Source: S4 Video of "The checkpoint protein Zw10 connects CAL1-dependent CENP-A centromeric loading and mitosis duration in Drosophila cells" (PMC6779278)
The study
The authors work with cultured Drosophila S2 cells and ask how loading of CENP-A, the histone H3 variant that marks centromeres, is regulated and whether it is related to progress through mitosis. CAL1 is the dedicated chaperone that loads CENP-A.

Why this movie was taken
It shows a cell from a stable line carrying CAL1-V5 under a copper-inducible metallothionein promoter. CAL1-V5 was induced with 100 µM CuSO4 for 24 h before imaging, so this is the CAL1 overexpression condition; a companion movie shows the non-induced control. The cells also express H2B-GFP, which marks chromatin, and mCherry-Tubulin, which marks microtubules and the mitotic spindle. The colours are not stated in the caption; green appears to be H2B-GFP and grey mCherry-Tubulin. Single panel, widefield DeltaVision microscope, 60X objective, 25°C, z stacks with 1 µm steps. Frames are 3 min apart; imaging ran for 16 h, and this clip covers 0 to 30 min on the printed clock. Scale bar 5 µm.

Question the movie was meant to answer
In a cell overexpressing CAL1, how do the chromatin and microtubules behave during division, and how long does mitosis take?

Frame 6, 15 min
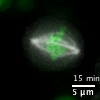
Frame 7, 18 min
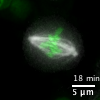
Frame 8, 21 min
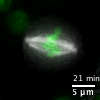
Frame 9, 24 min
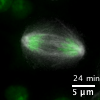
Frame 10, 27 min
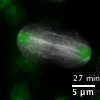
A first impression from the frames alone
Anaphase follows a still ragged plate within one interval, with no compact metaphase seen. Seen: at 21 min the H2B-GFP mass is uneven, with short poleward spikes and an arm outside the spindle. At 24 min the sister sets are already about 8 µm apart. Known: the spindle checkpoint monitors kinetochore attachment, not arm alignment, so loose arms alone need not delay anaphase. Inference: centromeres may have been bi-oriented under disordered arms, or the checkpoint may have been satisfied early. The second option matters because excess CAL1 could change CENP-A loading, kinetochore composition or checkpoint strength. A brief compact plate could also fall inside the 3 min gap.

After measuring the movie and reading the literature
Ragged chromosome plate before splitting looks ordinary
One fly cell with extra CAL1 split its chromosomes from a plate that was as narrow as in two control cells but had a more ragged outline, with an arm sticking out, and one cell with no attachment marker cannot show that a safety check was skipped.

The cause cannot be tested in this movie: there is one induced cell, no kinetochore marker, and no second induced H2B movie. What can be tested is the look of the plate.

The first reader saw a CAL1-overexpressing S2 cell enter anaphase from a ragged plate. With tubulin removed, the chromatin at 21 min has an irregular outline and an arm outside the spindle that persists over three frames. Three minutes later the sisters are about 8 um apart. But the plate is not wide along the spindle: its axial extent falls from 3.7 to 2.8 um between 12 and 21 min, and some apparent spikes are microtubules drawn into the green channel.

The comparison is mixed. For axial width, 2.8 um lies between the two controls (2.5 and 3.7 um). The jump in one interval is also seen in 2 of 2 controls (7.5-7.7 and 8.9-9.1 um), so it reflects the 3 min sampling. For outline, the result goes against a simple dismissal: in the last pre-anaphase frame the induced cell is the least solid of four cells at all four thresholds. Trimming thin protrusions narrows the gap and makes it overlap one control, without closing it. Controls reach similar raggedness earlier in metaphase, but the non-induced control tidies before anaphase, which this cell does not. The Zw10-depleted, checkpoint-impaired cell also carries a protruding arm, though its anaphase chromatin stays stretched out, unlike the apparently clean split here.

The paper prints what appears to be this same cell in Fig 2F, labels the ragged frame 'Metaphase', and reports the population effects: about 10% shorter mitosis, more laggards and shorter taxol arrest, with BubR1, Mad2, kinetochore proteins and attachment unchanged. A modest checkpoint weakening is therefore already published; this cell neither shows nor excludes it.

Imperfect alignment is described as common in S2 metaphases by electron microscopy, arms can be uncoupled from centromere alignment in S2 knockdowns, and human cells can satisfy the checkpoint by stable attachment with chromosomes still at the poles.

I hold ordinary variation with loose arms at about 80%. Bi-orientation is inferred, not seen. Left open is whether plate raggedness just before anaphase rises with CAL1; scoring the authors' more than 200 cells per condition would answer it.

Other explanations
1. Early or weakened checkpoint satisfaction from excess CAL1 contributes to this untidy plate: about 15%. FOR: mitosis about 10% shorter, n>200; shorter taxol arrest, n>100; lagging chromosomes about 13% against 6%; most ragged final plate of 4 cells and no late tidying; an arm also protrudes in the Zw10-RNAi cell. AGAINST: this cell's 18 min NEB-to-anaphase (Fig 2F) is a value many control cells also show (Fig 2G); BubR1, Mad2, CENP-C, Spc105R, Zw10 and attachment unchanged in populations, and taxol still arrests; no visible laggard here, whereas the Zw10 cell's chromatin stays stretched along the spindle in anaphase.
2. A tighter plate lasting under 3 min was missed: possible, about 25%, compatible with either account.
3. Projection, tilt or resolution affects the outline. How z was reduced for the movie is not verified (1 um steps), and spindle lengths and display gains differ between movies, so solidity is only roughly comparable. The persistent arm itself is real (artefact under 3%).
4. An unattached chromosome outside the spindle: about 3%. It stays joined to the plate at the equator and nothing lags, but it has no kinetochore marker.

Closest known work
Nearest: PMC6779278 (source, opened): same experiment; shorter mitosis, weaker arrest, more laggards. Left as new: only whether plate disorder just before anaphase differs with CAL1, untested.
PMC6003134 (opened): electron microscopy of S2 cells; imperfectly aligned metaphase chromosomes with kinetochores in tandem along the axis are common. Differs: fixed cells, kinetochores rather than arms, no CAL1 excess or anaphase timing.
PMC4686653 (opened): HeLa cells with hyper-stable Hec1 attachments enter anaphase with polar chromosomes. Same principle, attachment without alignment; differs in cell, mutant and severity.
PMC5155540 (opened): BubR1 mutants shorten NEB-to-anaphase in fly neuroblasts; no CAL1.
PMC2537813 (opened): S2 RNAi screen; centromeres congressed with arms poleward in some arrested knockdowns. Also reports loss of congression after zw10 or rod RNAi.
PMC6359495: search result only, not opened.

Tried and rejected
My first draft said controls enter anaphase from equally ragged plates and that the reader's refutation test was met; a check shows this only for axial width, not outline, and the statement is withdrawn. It also counted S10 as a one-step clean separation; S10 frame 10 stays one connected mass at 40-60%. Discarded: S3 axial FWHM (about 8 um, neighbouring nuclei); masks merged with neighbours in S3 frames 11-13 and S9 frame 2; off-spindle tubulin mask, too strict. S9 frame 10 is ambiguous: Fig 6D timing suggests anaphase (inference), so frame 9 is the main comparison and frame 10 is also given (4.0 um, solidity 0.90/0.88/0.87/0.78). If frame 10 is metaphase, the solidity contrast with this cell grows.

